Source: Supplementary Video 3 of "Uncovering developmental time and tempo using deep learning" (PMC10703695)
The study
The authors film large numbers of fish embryos and train a neural network (a Twin Network) that scores how similar two embryo images are. They use it to estimate developmental age and to study embryos kept under different conditions, including a range of temperatures.

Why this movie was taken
It shows representative zebrafish embryos from the temperature experiments. There are three panels side by side, each centred on one embryo inside its chorion: 26.5 °C (left), 28.5 °C (middle, the reference temperature) and 31.5 °C (right). Embryos lie in different orientations. Images are greyscale, with no fluorescent marker described; the paper reports a 2x objective on Keyence microscopes, with embryos in multiwell plates. The genotype of these embryos is not stated, and no drug treatment is mentioned. The printed clock, in hours:minutes post-fertilization (hpf), runs from 01:45 to 24:21 and is shared by the panels; frames are about 4 min apart, judging by the clock and the number of distinct frames. Scale bar 500 µm.

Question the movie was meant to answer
How does the course of embryonic development over the first day compare between the three temperatures?

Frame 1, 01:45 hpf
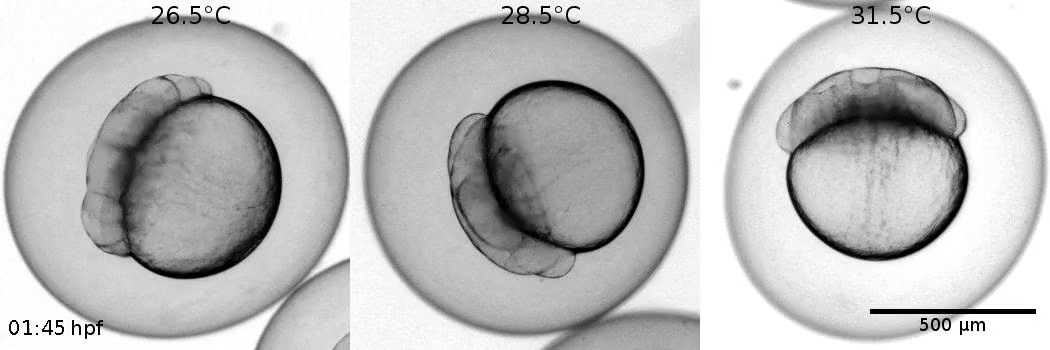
Each zebrafish embryo is a cap of dividing blastomeres on one large yolk cell, enclosed by a fluid-filled chorion. The cap will build the body and the yolk will feed it. Early cleavages are known to be fast and nearly synchronous, about 15 minutes apart at 28.5 °C, with essentially no growth between them. They run on maternal mRNA and protein until the zygotic genome takes over at the mid-blastula transition. Because fish do not regulate their body temperature, water temperature sets the rates of the cell cycle and later of morphogenesis. By the standard linear rule, development should run at about 0.89 times the reference rate at 26.5 °C and 1.17 times at 31.5 °C. The movie tests whether the embryos follow one programme at different speeds.

All three embryos are now in early cleavage: a few large, rounded, transparent blastomeres bulge from the animal pole, still sharply separate from the yolk. Overlapping cells prevent an exact count, but 16 to 32 would fit the clock. Streaks along the animal–vegetal axis of the 31.5 °C yolk are probably channels of cytoplasm that stream toward the cap. No temperature difference in stage can be read reliably yet, since the embryos lie at different angles and little time has passed.

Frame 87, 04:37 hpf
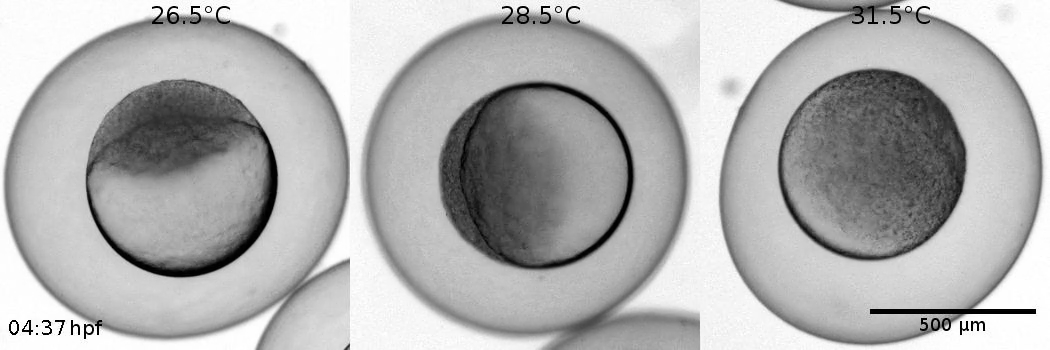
All three embryos pass from cleavage through blastula stages, and the order in which they begin epiboly gives the first readable temperature difference. Blastomeres divide without growing, so the large clear cells become a fine-grained mound, tall by 02:41, that then settles onto the yolk. The mid-blastula transition is known to fall near 3 hpf at 28.5 °C, but transcription is not visible here.

Next comes doming: the yolk cell bulges into the blastoderm, curving their nearly flat boundary, which first shows as a dark lens along it. The lens appears at about 03:25 at 31.5 °C, 03:53 at 28.5 °C and 04:13 at 26.5 °C, as the linear rule roughly predicts. In other studies, doming combines surface-cell spreading and intercalation of deep cells [PMC5364273], with softening of the central blastoderm.

By now the 28.5 °C blastoderm is a thin cap over a domed yolk, and the 26.5 °C boundary is clearly arched. The 31.5 °C embryo looks most advanced, but it has also turned, so its apparent coverage exaggerates epiboly.

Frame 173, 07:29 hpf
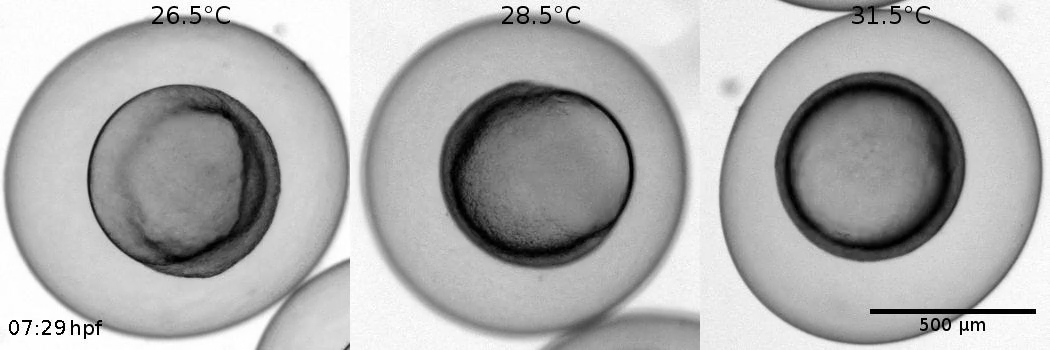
All three embryos enter gastrulation as the spreading blastoderm thickens at its margin into a germ ring, and they do so in temperature order. The ring shows faintly at 31.5 °C by 05:05 and clearly by about 05:25, at 28.5 °C by about 05:25 to 05:37, and at 26.5 °C faintly by 05:53 and distinctly by 06:09. This roughly fits the linear rule. In zebrafish, marginal cells turn inward here, driven by Nodal signalling, to form mesendoderm beneath the outer epiblast.

Each ring then looks thicker on one side, probably the embryonic shield, the dorsal organizer, though tilt could exaggerate it. The 28.5 °C embryo changes little between 06:01 and 07:01, which would fit the known pause in epiboly, then its cell layer reaches further over the yolk. At 31.5 °C the inner ring edge is gone and blastoderm lines the whole profile, probably because the margin has passed the equator. The embryos also roll, notably the 26.5 °C one before 05:37, so apparent coverage cannot be compared directly.

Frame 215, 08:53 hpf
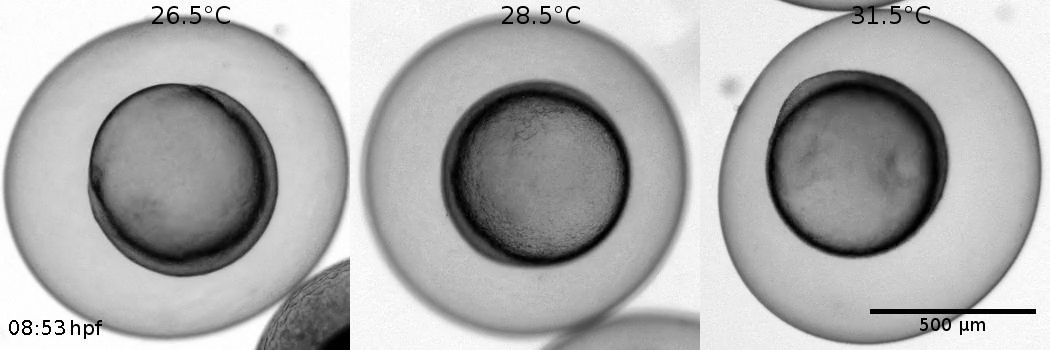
Convergence and extension now join epiboly, and the three embryos differ in form as well as coverage. At 26.5 °C the blastoderm margin advances from both sides over bare yolk and reaches the yolk's side by 08:53, still leaving a wide naked arc, so this embryo is clearly mid-epiboly. At 28.5 °C the bare yolk shrinks until cells line the whole profile by about 08:25, which suggests late epiboly, though any remaining yolk plug is hidden. In other work, yolk-cell microtubules and a contractile actomyosin ring help pull the margin vegetally.

At 31.5 °C the even cell layer becomes lopsided: one side thickens while the opposite side thins, and a blunt swelling stands out from about 08:13. This is probably the dorsal axis, built by cells converging, and the swelling its head end or tail bud. The swelling also travels around the yolk, through rolling or tissue extension. The linear rule predicts bud stage here. A ring-like shadow with a pale centre over the yolk from about 08:45 could be the closing margin or the tail bud seen face-on, so yolk closure cannot be confirmed.

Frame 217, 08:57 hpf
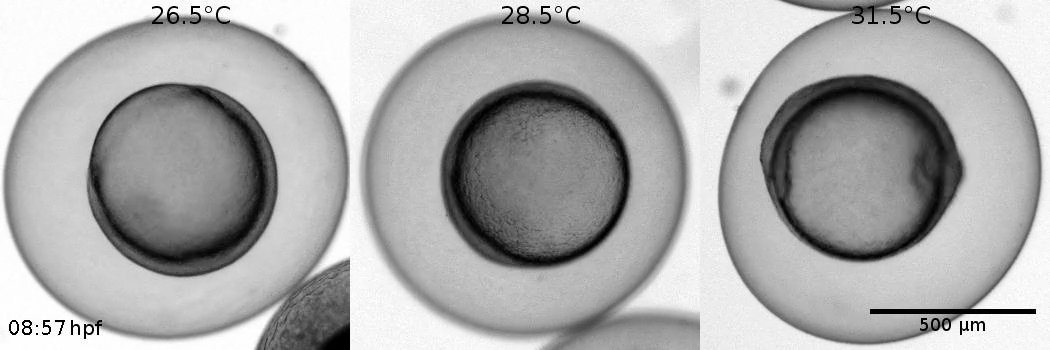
The 31.5 °C embryo has rolled inside its chorion, and the turn shows more of a body axis that was already there. Four minutes is too short to build what now appears: a thick band of tissue arching over one side of the yolk, a broad swelling at one end and a pointed bump at the other. The shadows seen across the yolk at 08:53 were probably these same end regions viewed more face-on. This makes rolling a likelier cause of the swelling's earlier travel than tissue extension.

The pointed bump, where folded tissue also indents the yolk, is probably the tail bud, formed where the blastoderm margin converges as epiboly ends. The broad end would then be the head, though which is which remains uncertain. The linear rule puts this embryo at about 10.4 h of reference development, around bud stage, which fits.

The 26.5 °C and 28.5 °C embryos barely change and still show no such ends.

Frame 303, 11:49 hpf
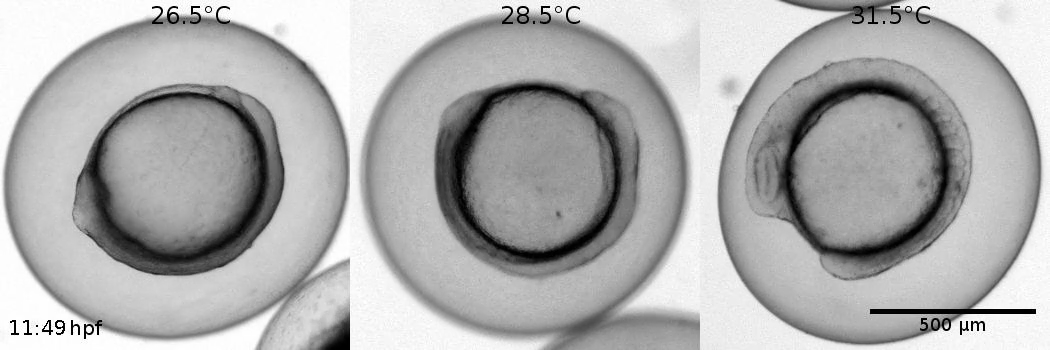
All three embryos now move from spreading over the yolk to building a head-to-tail axis, again in temperature order. A pointed end bulge, probably the tail bud, already stood out at 31.5 °C. It appears at 28.5 °C by 09:37 and at 26.5 °C by 10:37, a little ahead of the linear rule's bud-stage times, though rolling could shift when it shows.

At 31.5 °C the two ends approach each other around the yolk as the axis lengthens, probably by convergence and extension. By about 11:13 the broad end shows an oval, slit-like eye rudiment, clear by 11:49, which confirms the earlier guess that this end is the head. Transverse boundaries divide the trunk into somites from about 11:09. In other work, a segmentation clock times these, about one pair every 30 minutes at 28.5 °C and faster when warmer.

The 28.5 °C body also thickens and wraps further, while 26.5 °C still has thin tissue between its ends. Neither shows clear somites or eyes yet, although viewing angle may hide them.

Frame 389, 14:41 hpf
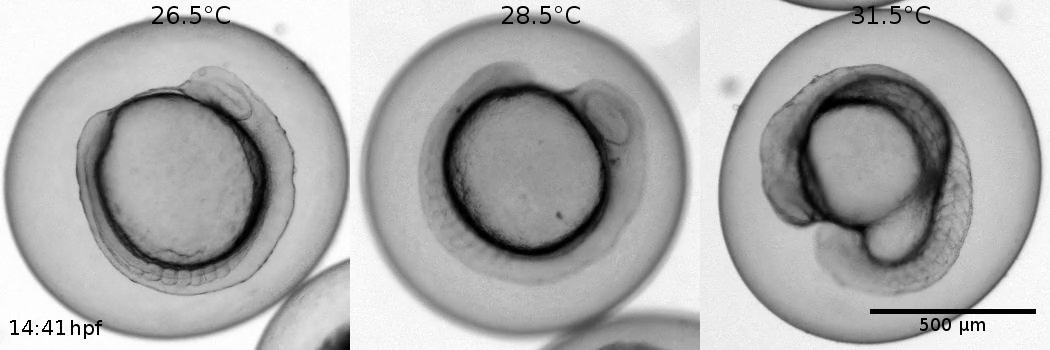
All three embryos are now in segmentation, and the warmest has begun reshaping its yolk. At 31.5 °C a shallow notch marks the yolk's posterior end by 13:53, and the yolk behind it pinches into a narrow lobe by 14:41, the start of the yolk extension. Tissues around the posterior trunk probably constrict the yolk, though the mechanism is not well understood. At 28.5 °C this is known to start near 16 hpf; the linear rule puts the notch at about 16.1 h of reference development, a good match. The tail bud thickens and curls beneath the head. The body band crossing the yolk from about 12:29 probably reflects rolling or twisting of the trunk, not new tissue.

Eye rudiments become readable at 28.5 °C by about 12:57 and at 26.5 °C by about 14:13, after 11:13 at 31.5 °C. Somites keep the same order: boundaries show at about 12:09 at 28.5 °C and between 13:29 and 13:41 at 26.5 °C, against 11:09 at 31.5 °C. One pace therefore seems to govern eye and trunk alike, though viewing angle affects when each is first seen. Both cooler yolks remain round.

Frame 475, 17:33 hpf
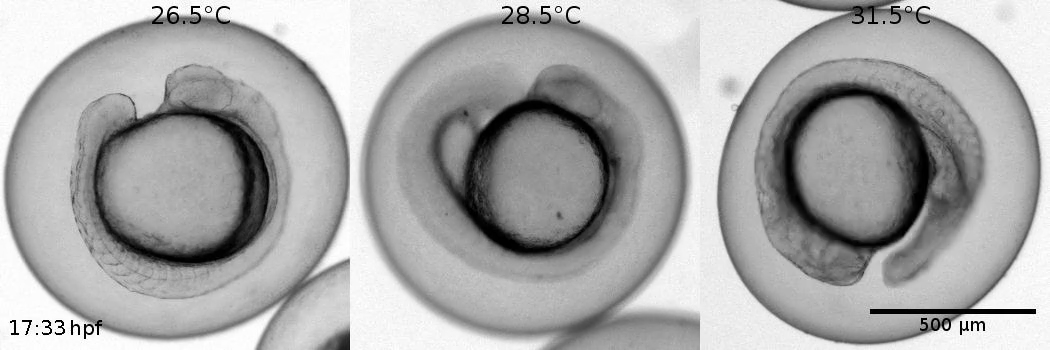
The yolk-extension step now reaches the 28.5 °C embryo, while the 31.5 °C embryo is freeing its tail. At 28.5 °C the posterior yolk flattens by 15:37, is notched by about 15:57 and forms a distinct lobe by 16:33 that narrows further. The same notch showed at 31.5 °C at about 13:53, so the delay is close to the linear rule. The main yolk ball shrinks in outline, mostly because yolk is redistributed into the lobe, probably with little consumption. At 26.5 °C the tail bud only lifts away from a flattening yolk, leaving a notch by 17:05 to 17:33. It has no lobe yet, as expected for about 15.6 h of reference development.

At 31.5 °C a gap opens behind the tail by 15:09, and the tail lengthens and uncurls as the yolk extension slims. Its somites now look chevron-shaped. The tail starts to change shape between frames at about 15:57, and posture changes sharply from 16:05 on, perhaps through the first muscle twitches, known to begin near 17 h at 28.5 °C. Sampling every 4 minutes cannot separate these from passive rolling.

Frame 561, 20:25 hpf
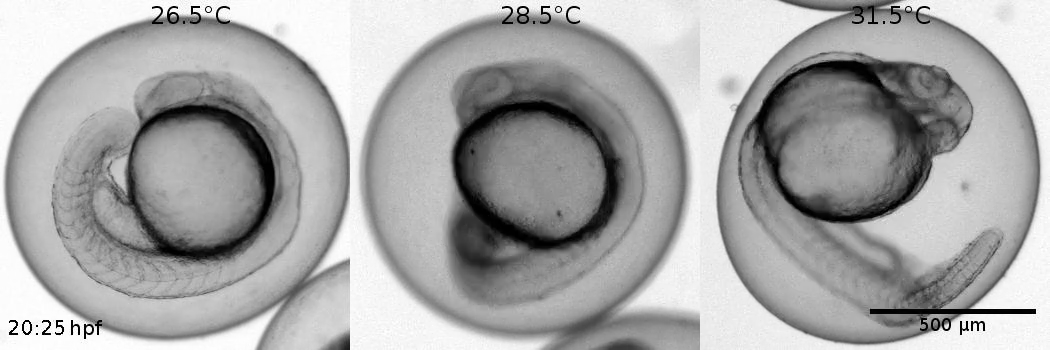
The onset of abrupt turning now also follows temperature, which strengthens the earlier guess of muscle twitches. At 31.5 °C posture keeps flipping. The 28.5 °C embryo shifts gradually from about 17:57, its tail changes shape abruptly at 18:49, and from 19:05 the embryo takes a new pose in nearly every frame, about three hours after the warmest embryo began. The linear rule predicts nearly that lag. The 26.5 °C embryo holds almost still, with only a slight roll by 20:25. In other work, electrically coupled spinal neurons drive each coil on one side of the trunk [PMC4179717], but the sampling still hides individual contractions.

At 26.5 °C the yolk turns concave behind the tail by about 17:53 and the yolk extension stands out as a lobe by 18:33 to 18:57, close to the predicted times. Its tail then lifts off, baring the gap beside the yolk, while its somites sharpen into chevrons.

At 31.5 °C the tail is long and mostly free. The eyes now contain round lenses, and a clear fluid space lies between the yolk and its thin covering near the head, probably the forming pericardial sac. A lens is also readable at 28.5 °C by 19:29.

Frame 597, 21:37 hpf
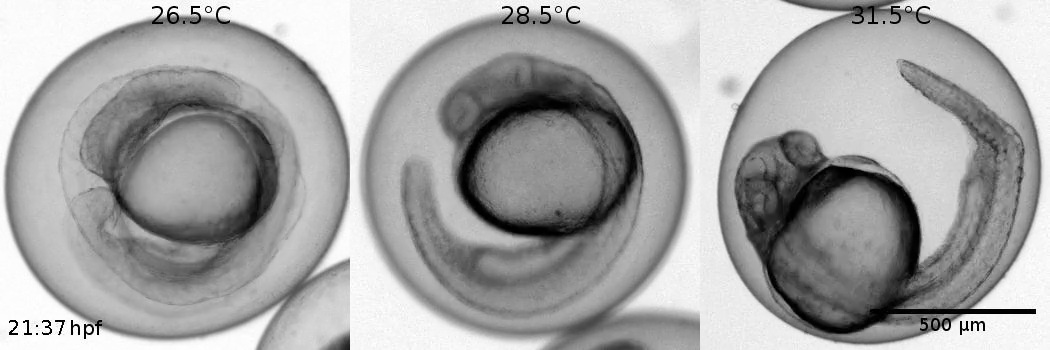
The 26.5 °C embryo now starts turning abruptly, completing the temperature order for this behaviour. Apart from a slight roll it lies still until 20:45, turns sharply at 20:49 and 20:53, and keeps changing pose afterward. The linear rule, applied to the warmer embryos' onsets, predicts between about 21.1 and 21.5 h, so this is slightly early but within what sampling and passive rolling allow. The spinal motor circuit and trunk muscle have probably just become able to drive coils. From about 21:21 its frames overlay two successive poses, so smooth-looking turns need not be slow.

The 28.5 °C embryo reverses end for end repeatedly until about 21:01. From 21:05 its head stays on one side while the tail alternates between an open arc, as at 21:13, 21:25 and 21:37, and a folded shape, as at 21:21 and 21:33, so trunk muscle is probably still bending the body. The open views show a clear yolk extension and a constriction across the brain, probably the midbrain–hindbrain boundary.

At 31.5 °C the tail bends at changing angles relative to the yolk, favouring active contraction over rolling alone. The fluid space beside the head persists across views, supporting a pericardial sac, although no heartbeat can be resolved.

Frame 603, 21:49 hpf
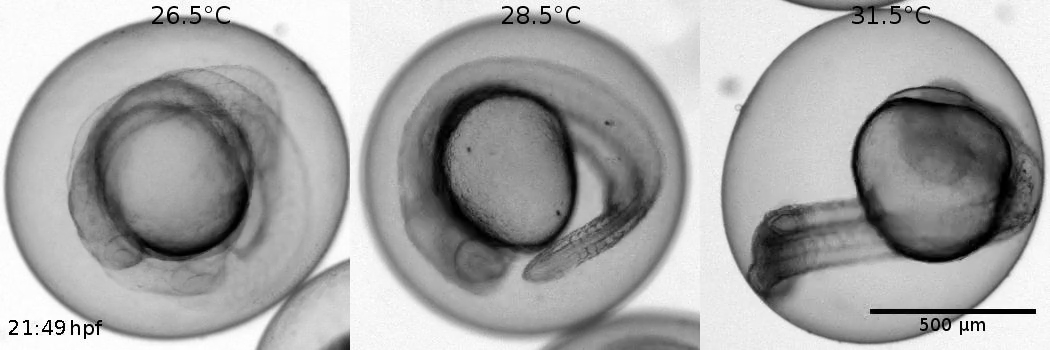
All three embryos reorient within these 12 minutes, and the 28.5 °C embryo's tail movements continue. Its tail goes from a smooth curve to folded under the yolk by 21:41, to sharply bent by 21:45, and then back toward the head by 21:49. Because the tail changes shape relative to the yolk, trunk muscle is probably contracting; rolling alone would not do this. Spontaneous coils are known to be brief and intermittent, and each one can leave the embryo in a new pose.

The 31.5 °C embryo reverses end for end by 21:41 and turns again in each later frame, its long, free tail bending at different points. Side and end-on views now show an optic cup around a lens, and the clear space between head and yolk persists. The eyes still look unpigmented, though the linear rule places this embryo near 25.4 h of reference development.

The 26.5 °C embryo moves between distinct poses too: two heads and two tail outlines overlap in the same frames, most plainly at 21:49, because each frame blends two successive positions. It has therefore turned abruptly rather than rolled slowly, though contraction itself is not caught. Its shorter tail still wraps close to the yolk.

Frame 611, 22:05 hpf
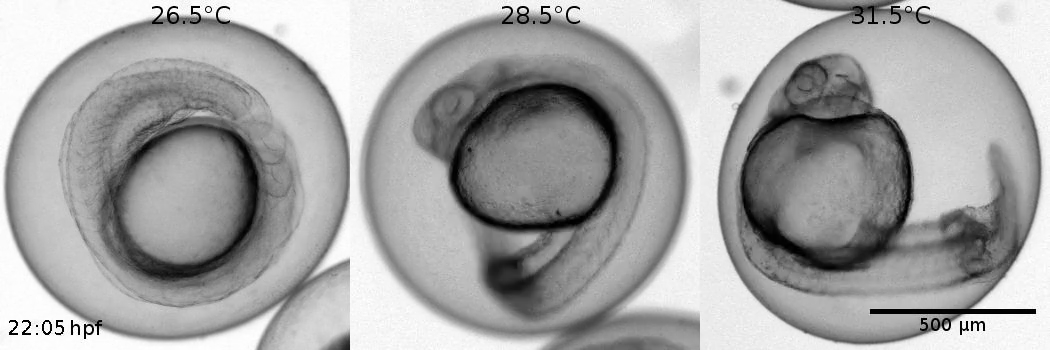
All three embryos keep changing pose, as expected once spinal circuits and trunk muscle can drive coils at each temperature. At 31.5 °C the pose changes in every frame: the free tail goes from an open arc at 21:53 to a bend on the other side of the yolk at 21:57, is folded sharply near the chorion by 22:01 and still folded in a new orientation at 22:05. These changes in shape again point to muscle contraction. The 28.5 °C embryo turns nearly end for end between successive frames from 21:53 to 22:05, its tail opening at 22:01 and folded at 21:57 and 22:05. The 26.5 °C frames still blend two successive positions, with overlapping heads and tails, so its apparent slow drift is really a series of separate poses. Its tail stays close to the yolk in each.

At 31.5 °C the yolk is concave beneath the head at 22:01 and 22:05, beside the clear probable pericardial space. The enlarging sac may indent it, or body bending may press it. Fine dark specks along the trunk may be the first melanophores, but the eyes remain pale.

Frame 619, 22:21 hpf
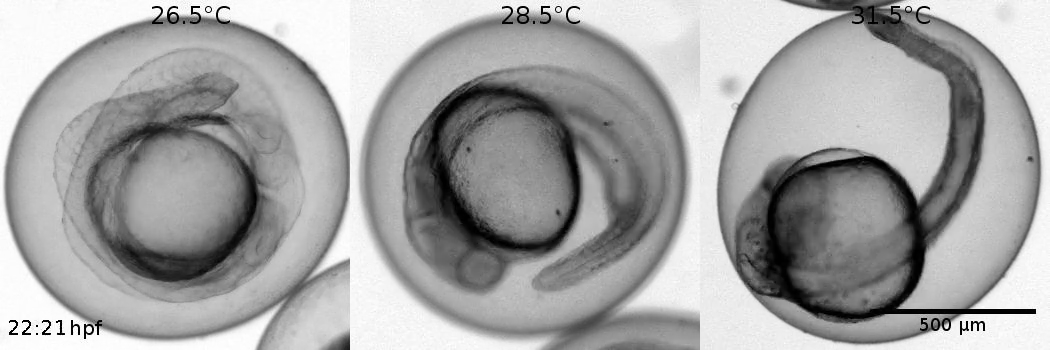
Trunk muscle contractions probably keep reshaping the two warmer embryos, and the chorion turns some of that bending into rotation of the whole body. At 31.5 °C the sharp tail bend persists through 22:09, loosens into an S-curve by 22:13, and by 22:17 the tail reaches the chorion, where pushing against it could swing the body around. By 22:21 the head has swung about a quarter turn and the tail bends to the opposite side. At 28.5 °C the tail stays folded until 22:13. The embryo then reverses end for end by 22:17 and back by 22:21, with its tail an open arc both times.

The 31.5 °C yolk stays concave or flattened beside the clear, membrane-bound space near the head despite these different postures. This favours the probable pericardial sac over bending as the cause, though no heart is resolved. Fine specks, possibly melanophores, recur on trunk and head.

At 26.5 °C two positions overlap in each frame: a blunt tail tip appears beside one head by 22:17, while a second head and trunk outline lies elsewhere. The embryo is shifting between separate poses, probably through coils, and not rolling steadily.

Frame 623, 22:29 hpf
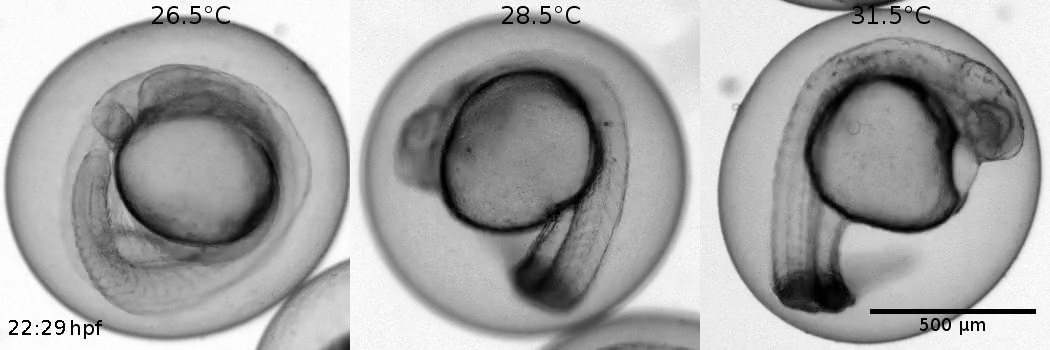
The two warmer embryos keep folding their tails against the chorion, probably through trunk muscle contraction. At 31.5 °C the tail is bent at the chorion at 22:25, and by 22:29 the embryo has swung end for end, its straight trunk ending in a sharp fold with the tail tip out of focus beyond. At 28.5 °C an open arc straightens near its end, then doubles under by 22:29. The dark folds in both are probably tail turned along the light path, not pigment or dying tissue.

The new side view at 31.5 °C gives the best support yet for the pericardial sac: a clear, membrane-bound space sits in a yolk concavity beneath the eye, where the heart is known to form. Specks line the dorsal trunk and move with it, which fits early melanophores rather than chorion debris; the eye is still largely unpigmented.

At 26.5 °C both frames blend two positions, so the turn cannot be timed within them. The clearer outline at 22:29 brings the segmented tail and yolk extension into profile, with the tail curved around the yolk and its tip near the head.

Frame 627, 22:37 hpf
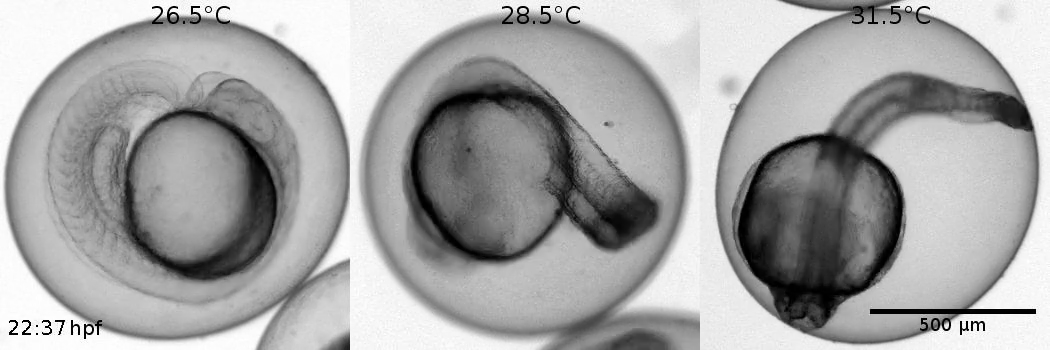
At 31.5 °C, trunk and tail muscle probably bend the body to alternate sides. The tail unfolds by 22:33 and reaches the chorion, curving to one side of the trunk axis, then curves to the opposite side by 22:37. The yolk faces the viewer with the trunk visible behind it both times, so this looks like a real reversal rather than a flipped view. Spontaneous coils are known to alternate left and right, though several could fall between frames. The head also swings about a quarter turn, probably as the tail pushes on the chorion.

At 28.5 °C the folded tail opens into a smooth arc by 22:33 and doubles under again by 22:37. In both warm embryos the dark folds vanish when the tail opens, supporting an optical cause rather than pigment or cell death.

At 26.5 °C the frame at 22:33 still overlays two positions, and by 22:37 one dominates, with chevron somites and yolk extension in clear profile. Its tail still curls toward the head. Blending makes the change look more gradual than it was, so slow rolling is not shown.

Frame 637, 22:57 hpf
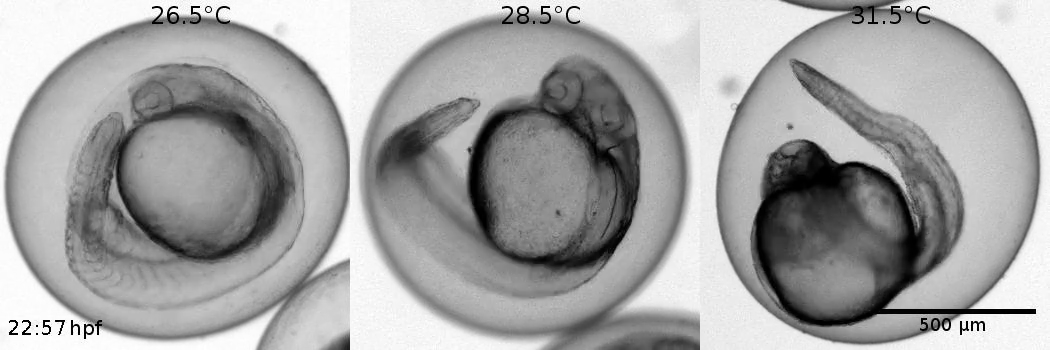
The 26.5 °C embryo turns too abruptly for passive rolling to be the likely explanation, so its trunk muscle is probably coiling. It reverses nearly end for end by 22:41, changes less between 22:49 and 22:53, then flips again by 22:57. Its tail still curls round the yolk with the tip near the eye, so it lags in form while sharing the behaviour.

At 31.5 °C, the tail's bend switches sides at 22:41, 22:45 and 22:53 as the head swings about a quarter turn each time, and is held from 22:45 to 22:49. This fits alternating coils. Similar poses recur, though, and single coils are known to last about a second, so most frames probably catch resting poses: the tail, too long to lie straight, bends against the chorion. Earlier notes may therefore have read held bends too directly as contraction. By 22:57 the embryo rolls sideways, showing pale tail margins, probably fin fold.

The 28.5 °C embryo opens its tail by 22:41, reverses end for end by 22:45, returns almost exactly to its first pose by 22:49 and turns again in each later frame. Its lensed eyes remain largely unpigmented.

